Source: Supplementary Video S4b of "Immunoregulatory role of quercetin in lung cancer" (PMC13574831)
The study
The authors test what quercetin, a plant flavonoid, does to lung cancer cells in culture, in mice and in lung slices. In culture they use two human lines, A549 (lung adenocarcinoma) and H520 (lung squamous cell carcinoma).

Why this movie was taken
It is one of three repeat films (S4a-c) of a wound healing (scratch) assay on H520 cells treated with 50 µM quercetin; separate films show control H520 cells. Cells were grown in a 24-well plate for 24 h, treated with mitomycin C for 1 h, scratched once with a 100 µl pipette tip, washed three times with PBS, and given medium with quercetin; filming began immediately. Single-panel phase contrast, greyscale, with no fluorescent marker. The cell-free band between the two cell sheets is the scratch. One image every 20 min for 20 h (61 frames). No clock, label or scale bar is seen in the first and last frames.

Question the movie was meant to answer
How do the cells and the width of the scratch behave over 20 h in the presence of quercetin?

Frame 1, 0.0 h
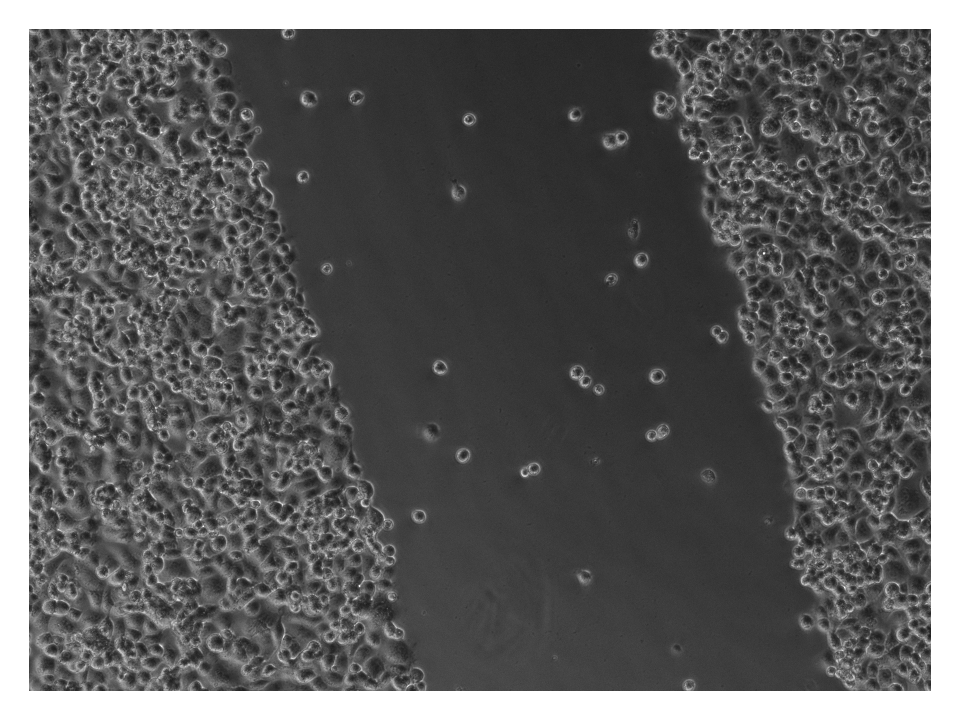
Two sheets of H520 lung squamous carcinoma cells face each other across bare plastic left by the pipette tip. In epithelial sheets generally, losing neighbours on one side lets edge cells polarise: Rac- and Arp2/3-driven actin pushes out lamellipodia, integrins grip the substrate, myosin pulls the cell body forward, and cadherin junctions transmit that pull to the rows behind. Mitomycin C crosslinks DNA and blocks division, so any closure should come mostly from spreading and migration. The test is whether this response proceeds under 50 µM quercetin, which in other cancer cells lowers PI3K/Akt signalling and slows migration (shown for hypoxic colon cancer cells at 10–40 µM, PMC12709980); judging its effect here needs the control films.

At this moment the wound is fresh and the cells have not visibly responded. Both margins are sharp and nearly parallel, and the edge cells are compact or rounded, without broad lamellipodia reaching into the gap. Behind them, flat polygonal cells packed in close contact are interspersed with round, phase-bright cells and clusters, probably loosely attached or piled on the sheet. About two dozen single, paired or clumped cells lie in the gap, nearly all round, probably scraped off or left after washing; one near the left margin is already partly flattened, so at least some may be able to grip. Quercetin has only just been added, so this is effectively the baseline.

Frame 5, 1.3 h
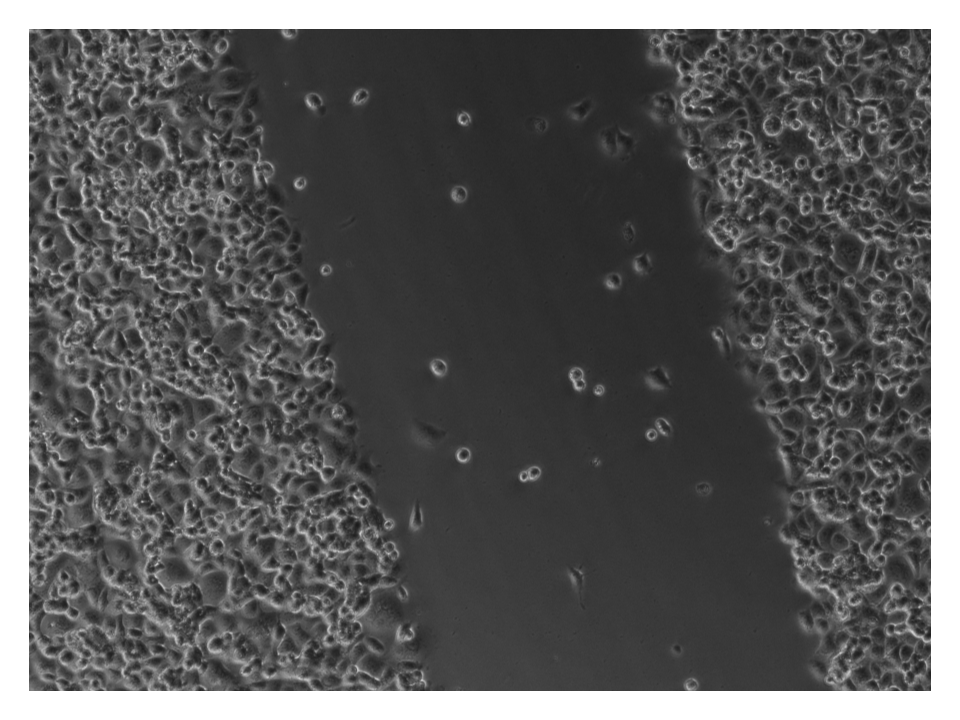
The cells are re-gripping the plastic and starting to spread, so quercetin has not blocked the early adhesion and actin response. Some isolated cells in the gap settle the viability question left open at baseline. Several that were round and phase-bright have flattened, darkened and put out pointed processes, starting with those near the upper right margin by 0.3 h, while others later became spindle-shaped. This probably reflects integrin engagement followed by actin-driven protrusion. Many neighbours remain round, so attachment is uneven; whether they are slower, damaged or dying is unclear.

At both margins, edge cells have lost their beaded, rounded outline and extend thin, low-contrast fringes onto the plastic. The gap has narrowed only slightly, which fits front-row spreading more than movement of whole sheets. Behind the edge, separate round cells have merged into continuous folds among flatter cells, probably as contacts re-form after the washes, although a small focus shift could contribute.

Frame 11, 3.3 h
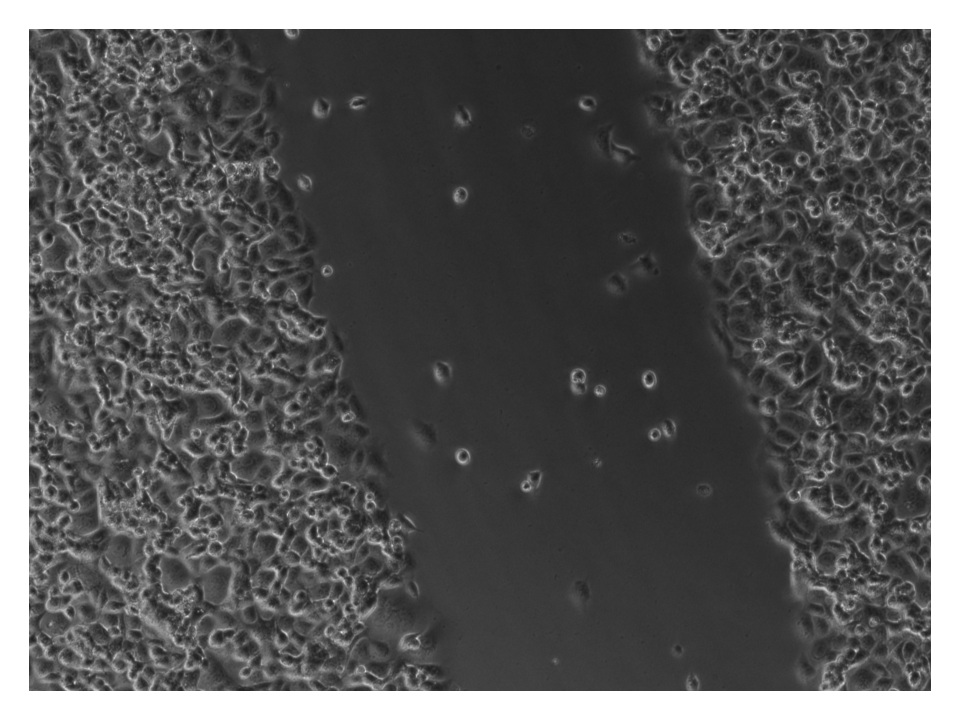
Both sheets are now creeping onto the plastic by spreading their front rows, so the edge response continues in quercetin. The gap narrows slowly and fairly steadily, by roughly a tenth or less, with both margins contributing. The low-contrast fringes have become flattened cells, clearest at the lower part of the left margin, where one broad, thin cell leads. These edge cells stay in contact with those behind, which fits collective advance, with lamellipodia probably pulling through cell junctions. A spindle-shaped cell just ahead of that margin is reached and joined by the sheet.

Among isolated cells, attachment proves reversible. Some round ones flatten or elongate, but two spread cells near the right margin contract and become round and phase-bright again by about 3 h. They may be losing adhesion under stress or rounding for mitosis, if already past S phase when mitomycin C acted. Neither has divided or visibly broken up, so the cause remains open.

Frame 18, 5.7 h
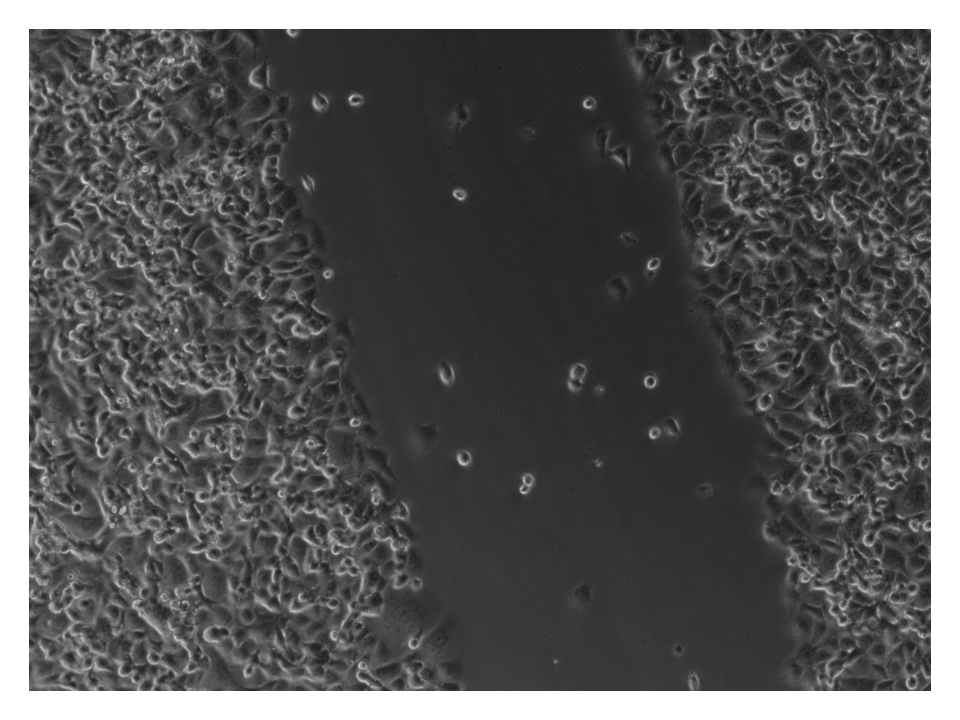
Both sheets keep advancing slowly under quercetin, and the gap narrows by roughly another 3–4% of its starting width with no burst or stall. Flat, dark front-row cells now line more of the left margin, and new ones protrude from the lower right margin late in the interval. The edge cells stay attached to those behind, so junctions are probably holding while protrusions pull the front forward. The broad leader low on the left gains little ground, so it is not drawing out a finger of followers.

Within the left sheet, beaded clusters of rounded cells give way to smoother folds and flatter cells. This probably reflects spreading and tightening contacts, a flexible pool of cell area that can feed closure without division.

Isolated cells still switch both ways. A flattened cell near the upper centre draws out into a spindle, while a spread cell near the right margin pulls in and is round by about 5 h. In the low mid-gap pair, one member that had spread by 3 h contracts and is round again by 5.3 h. Neither rounded cell has divided, so detachment stress and mitotic arrest both remain possible.

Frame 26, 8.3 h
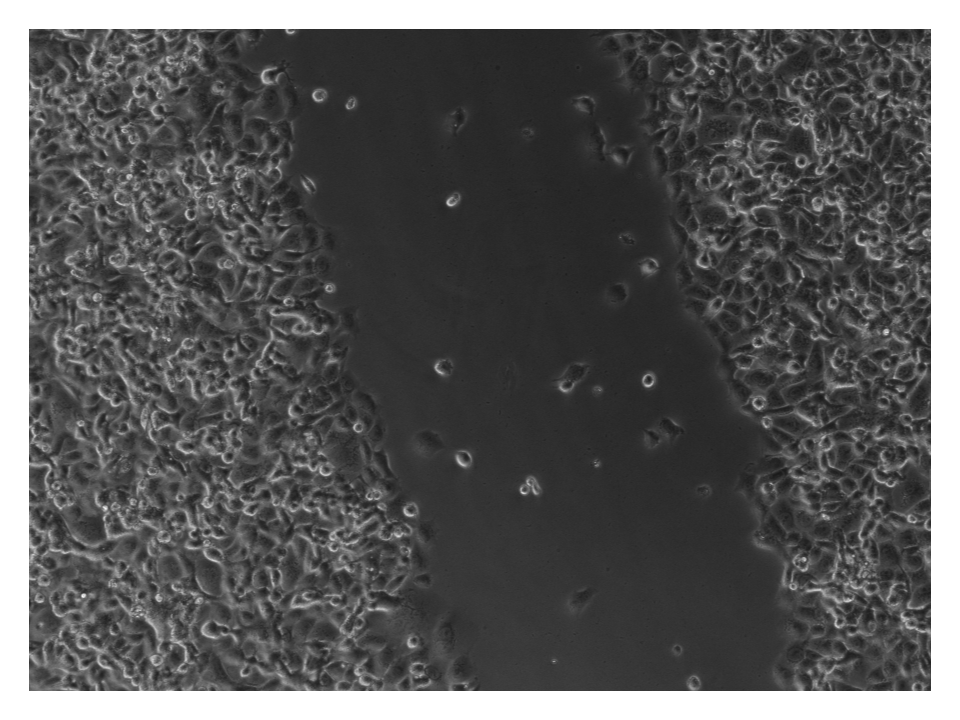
Front-row cells keep protruding and gripping, so both sheets still advance under quercetin, but slowly: the gap narrows by only about another 5%, unevenly along its length. Flat cells gain ground at the top and lower part of the right margin and low on the left, while the middle of the left margin barely moves. The followers stay joined to these cells, which fits local traction shared through junctions, without fast-moving fingers.

Among the isolated cells, attachment and rounding go on side by side. One member of the mid-gap pair flattens from about 6 h while its partner stays compact and bright, and two round cells nearer the right margin have spread by 8.0 h, so staying round for hours did not mean they were dead. By contrast, an elongated cell nearer the left margin rounds up by 6.0 h, pinches into two lobes at about 7 h, then becomes a single rounded body again. One member of the low mid-gap pair also turns lobed by 8.0 h. These could be divisions that fail to finish or strong cortical contraction and blebbing; neither has yielded separate daughters.

Within the left sheet, rounded clusters persist and the smoothing noted earlier does not clearly continue. Small bright grains in places may be blebs or debris from dying cells, but death cannot be confirmed without a marker.

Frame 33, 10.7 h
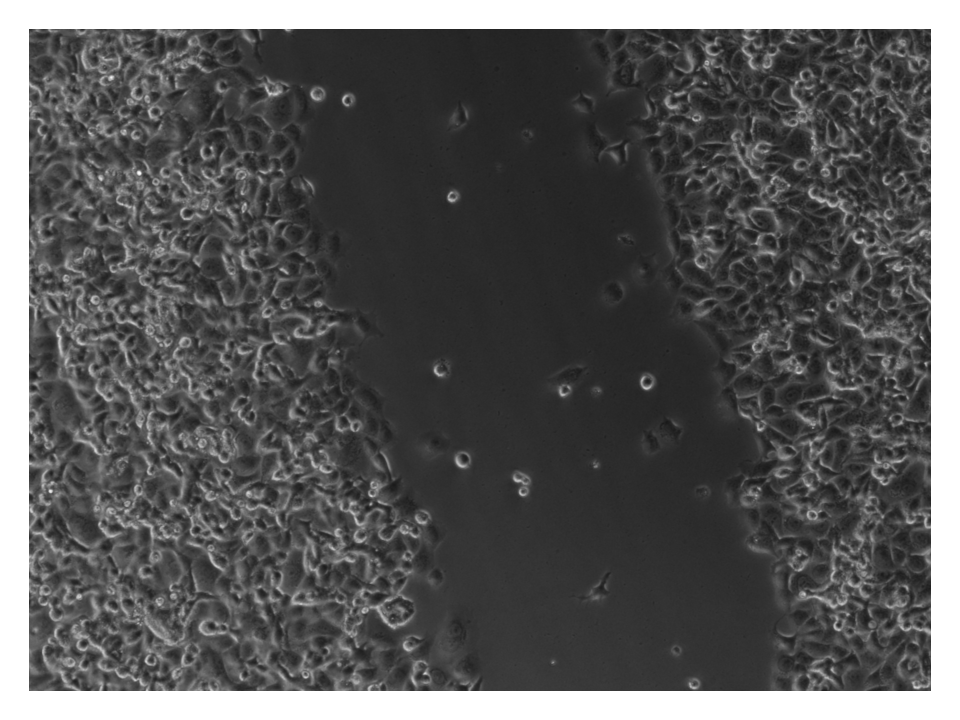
Both sheets are still closing the wound under quercetin by local protrusion, but the left sheet suffers an abrupt local loss. A very large, flat cell at its lower edge turns coarse-textured at about 10.3 h and by 10.7 h has shrunk to a compact, grainy, lobed body, leaving bare plastic where it had spread. Its adhesions must have let go within about 20–40 min, probably as the cell dies, although violent contraction is possible and there is no death marker. The thin cells beyond it hold their place, so the front is not torn back.

Elsewhere the slow pace holds, and the gap narrows by roughly another 3–4%. In the middle of the left margin, which had barely moved, one cell now extends a pointed process onto the plastic while still joined to the cells behind. Near the top of the right margin, scattered spread cells link with each other and the sheet, enclosing a small bare patch, so the edge gains ground by capturing attached neighbours as well as by crawling.

Isolated cells remain unequal. A round cell beside the right margin flattens by about 9 h, and a spread cell low in the gap becomes star-shaped, probably as its edge retracts between adhesions. In the mid-gap pair, one stays spread while the other is round. In the low pair, one member is repeatedly pinched into two lobes without separating, while the cell nearer the left margin blebs.

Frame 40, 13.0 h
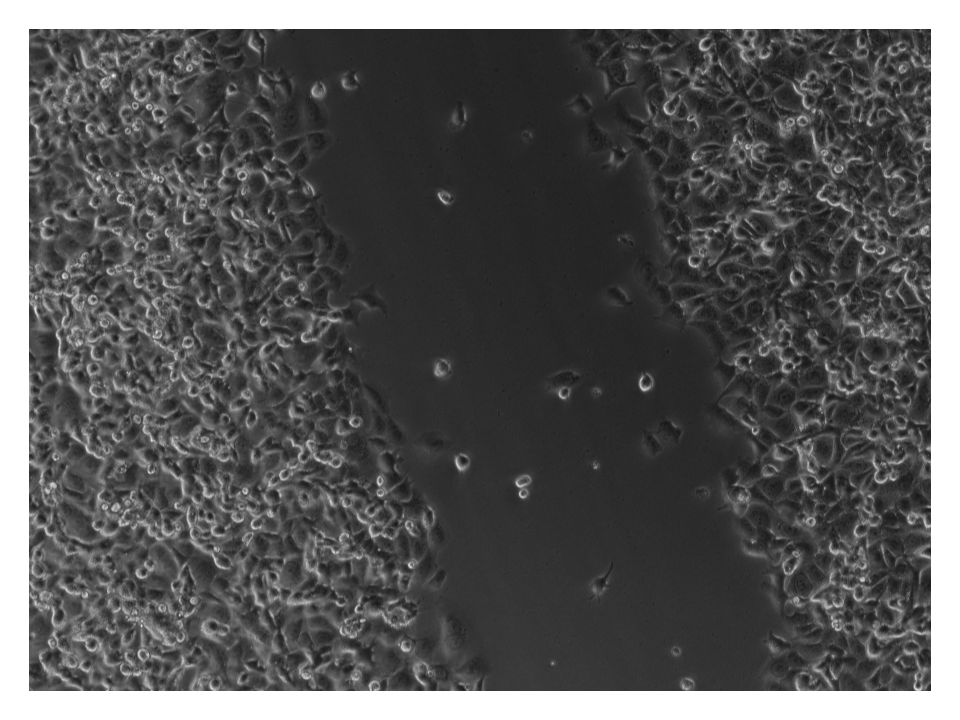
Both sheets keep closing the wound under quercetin at about the same slow pace, the gap narrowing by roughly another 5%. The right sheet contributes along its whole length, most at the top, where linked cells begin to fill the bare patch they enclosed, and also along its middle and lower edge, where front cells push out blunt, low-contrast fringes. Just behind them, cells look flatter and more polygonal, so spreading probably reaches a row or two back and supplies area without division.

Capture also continues: the upper left margin reaches the first of two round cells ahead of it, and flat cells lying just off each margin become continuous with the sheets. The second round cell throws out a long process at about 12 h and starts to crawl along the wound, parallel to the margin. The pointed cell midway down the left margin broadens at its tip and stays tethered, but gains little ground, so it is still not leading a finger.

Most other isolated cells change shape but barely travel. A flat cell near the right margin contracts to a spindle, and the star-shaped cell low in the gap narrows to one long process, probably as weaker adhesions release. The two-lobed cell of the low pair smooths into one body by 13 h, so any attempted division has failed. The shrunken grainy body low in the left sheet has not re-spread, which favours death, though this remains unproven.

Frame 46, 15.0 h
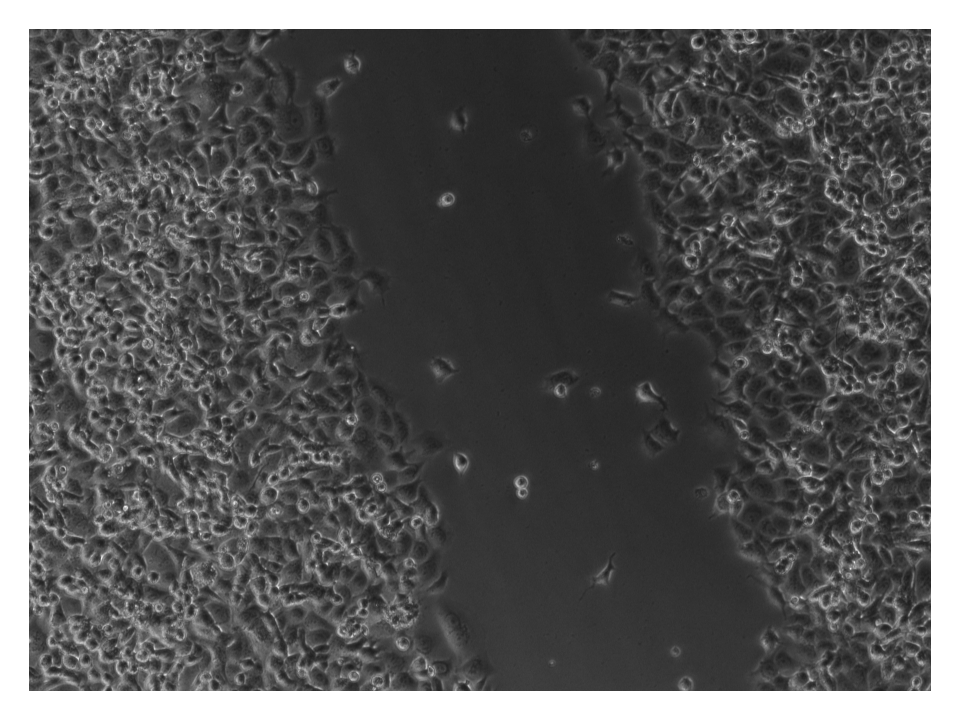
The wound keeps closing slowly under quercetin, with the gap narrowing by only a few percent, and the left sheet now gains most clearly along its lower-middle edge. There, front cells and those just behind them flatten into broad polygons, and a spread cell that lay just ahead becomes continuous with the margin. This fits spreading plus capture, with junctions keeping followers attached. The pointed cell midway down that margin reshapes its tip but gains no ground.

Isolated cells can still attach after many hours. A mid-gap cell, round at 13 h, flattens and puts out short processes, and another near the right margin extends a process toward a spread pair from about 14 h, probably by actin-driven protrusion. At the upper left, the nearer round cell elongates against the sheet. By contrast, a spread cell at the upper right margin contracts and brightens, and the mid-gap round pair stays unspread. Adhesion therefore remains reversible and uneven. Deeper in the left sheet, rows of rounded cells and grainy clusters persist, so flattening there is limited mainly to the front.

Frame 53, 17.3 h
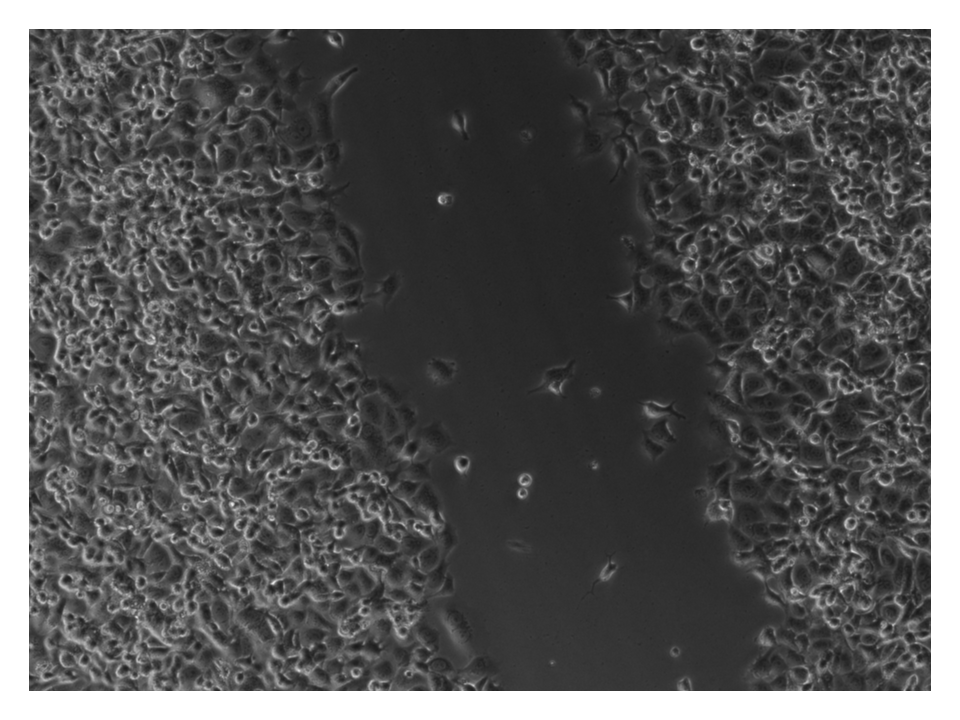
The wound still closes slowly under quercetin, the gap narrowing by roughly another 3–5%. The left sheet gains ground along its upper-middle and lower-middle edge, where front cells stay flat and joined to those behind. The pointed cell midway down that margin now moves a little forward, but its link to the sheet thins without drawing followers out. It is probably pulling against a weakening junction rather than becoming a leader.

Isolated cells still vary. At the upper left, the outer round cell keeps crawling along the wound, roughly a cell diameter in this interval, with a short process at its front; a lone cell can therefore migrate under quercetin, faster than the sheet edge advances. The bright member of the mid-gap pair no longer stands out from about 16.3 h; both probably now form one flattened, many-pointed patch. Near the right margin, a cell contacts its spread neighbours, while another becomes forked and reaches the sheet. The contracted upper-right cell elongates again. Conversely, the cell low in the gap contracts to a bright spindle, and the low pair stays round.

In the left sheet, the apparent graininess varies with focus, so it gives no firm evidence of increasing death.

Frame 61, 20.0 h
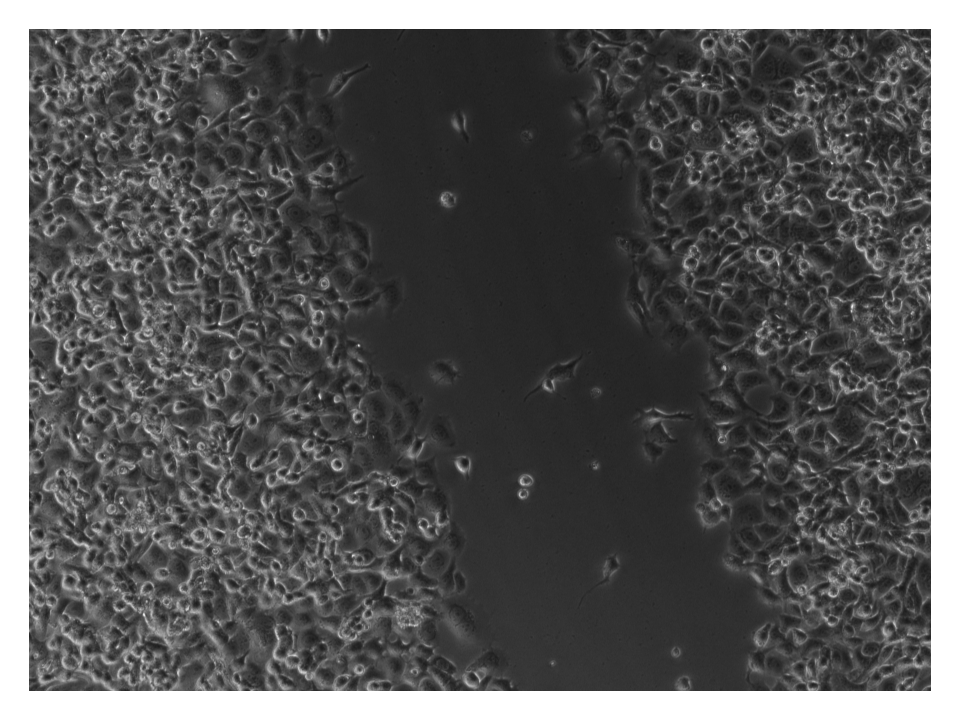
Both sheets of H520 cells are still closing the wound under quercetin, and the gap narrows by roughly another 5%. Flat cells still advance along the lower-middle of the left margin and come within about a cell's width of the bright cell ahead of it, without clear contact. The pointed cell midway down that margin broadens into a fan joined to the sheet behind, so my idea of a weakening junction now looks less likely. On the right, the forked cell stretches along its margin and merges into it, while a spread cell in the gap extends a process almost to the sheet: capture again adds to crawling.

The mid-gap patch elongates and the bright spindle low in the gap flattens around a longer tail, so protrusion and adhesion persist. The low pair ends round, although one member spread for about three hours early on: its grip was lost and not regained. The shrunken grainy body low in the left sheet has not re-spread, with death unproven.

Just over a third of the wound has closed over 20 h, with no burst or finger. Motility clearly survives 50 µM quercetin, but the three untreated H520 films reach closed or nearly closed wounds by this time, so closure here is slower than untreated.

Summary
H520 cells closed this scratch slowly, by front-row spreading, adhesion and collective crawling. At 0 h the edge cells were compact and the margins sharp. By 1.3 h thin fringes extended onto the plastic, and by 3.3 h flat cells had narrowed the gap by about 8% while staying joined to the cells behind. This fits actin-driven protrusion pulling on followers through junctions, though neither actin nor junctions were labelled. Between about 5 and 20 h both sheets kept gaining ground unevenly, with local advance shifting along each margin and no multicellular fingers. From about 3 h, and more often after 10 h, the sheets also gained ground by capturing cells lying just ahead. Flattening reached a row or two behind the front by 13 h, while rounded clusters persisted deeper in. At 10.3–10.7 h one very large flat cell low in the left front collapsed into a grainy body, probably dying. Isolated cells flattened, elongated or rounded up repeatedly; two pinched into two lobes but neither separated, and I saw none divide, as expected after mitomycin C. By 20 h just over a third of the wound had closed.

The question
The movie answers the descriptive question clearly: in 50 µM quercetin, H520 cells spread, stay connected and advance, but the scratch remains open. Mean gap width falls by about 8% by 3.3 h, about 20% by 10.7 h, and about 35% by 20.0 h. The 0.0, 3.3, 10.7 and 20.0 h frames show this best. The first hours are somewhat faster (about 2.4% of the starting width per hour, then 1.5–1.7%), probably because initial spreading adds quickly to the front. Compared with the paper's other films, closure is slower with quercetin: at 10.7 h the gap is about 50–60% of its start in the three controls but about 67–81% in the three treated films, and by 20 h the controls are closed or nearly closed while the treated films keep roughly 44–67%. One field per film, and repeats that vary, leave the size of the effect uncertain; the movies do not say which molecule is responsible. Grainy clusters do not establish toxicity.

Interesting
1. Most isolated cells reshape but barely travel: many mid-gap cells lie within about one to one and a half cell diameters of their 0 h positions at 20 h, while each margin advances two to three. One exception at the upper left crawled about three diameters between 10.7 and 17.3 h, faster than the front. Neighbour contact may supply persistent polarity, or sparse cells may grip poorly. I am fairly sure of the pattern, not the cause. Test: track single and edge cells with and without quercetin, varying substrate coating and E-cadherin.

2. Attachment is late and reversible: some cells round for hours later spread, and others contract. In the low pair one member spread for about three hours, rounded, spent about five hours lobed, then stayed round. This could reflect integrin engagement, contractility, failed cytokinesis or damage. I am confident of the shape changes. Test: paxillin, actin and histone reporters, a viability dye, and ROCK or integrin inhibition.

3. Sheets incorporate isolated cells, for example at the upper left and along the right margin by 20 h. Scraped survivors could therefore inflate apparent migration. I am fairly confident of contact, less so of junction formation. Test: label isolated cells, stain E-cadherin, and compare with a debris-free barrier-insert gap.

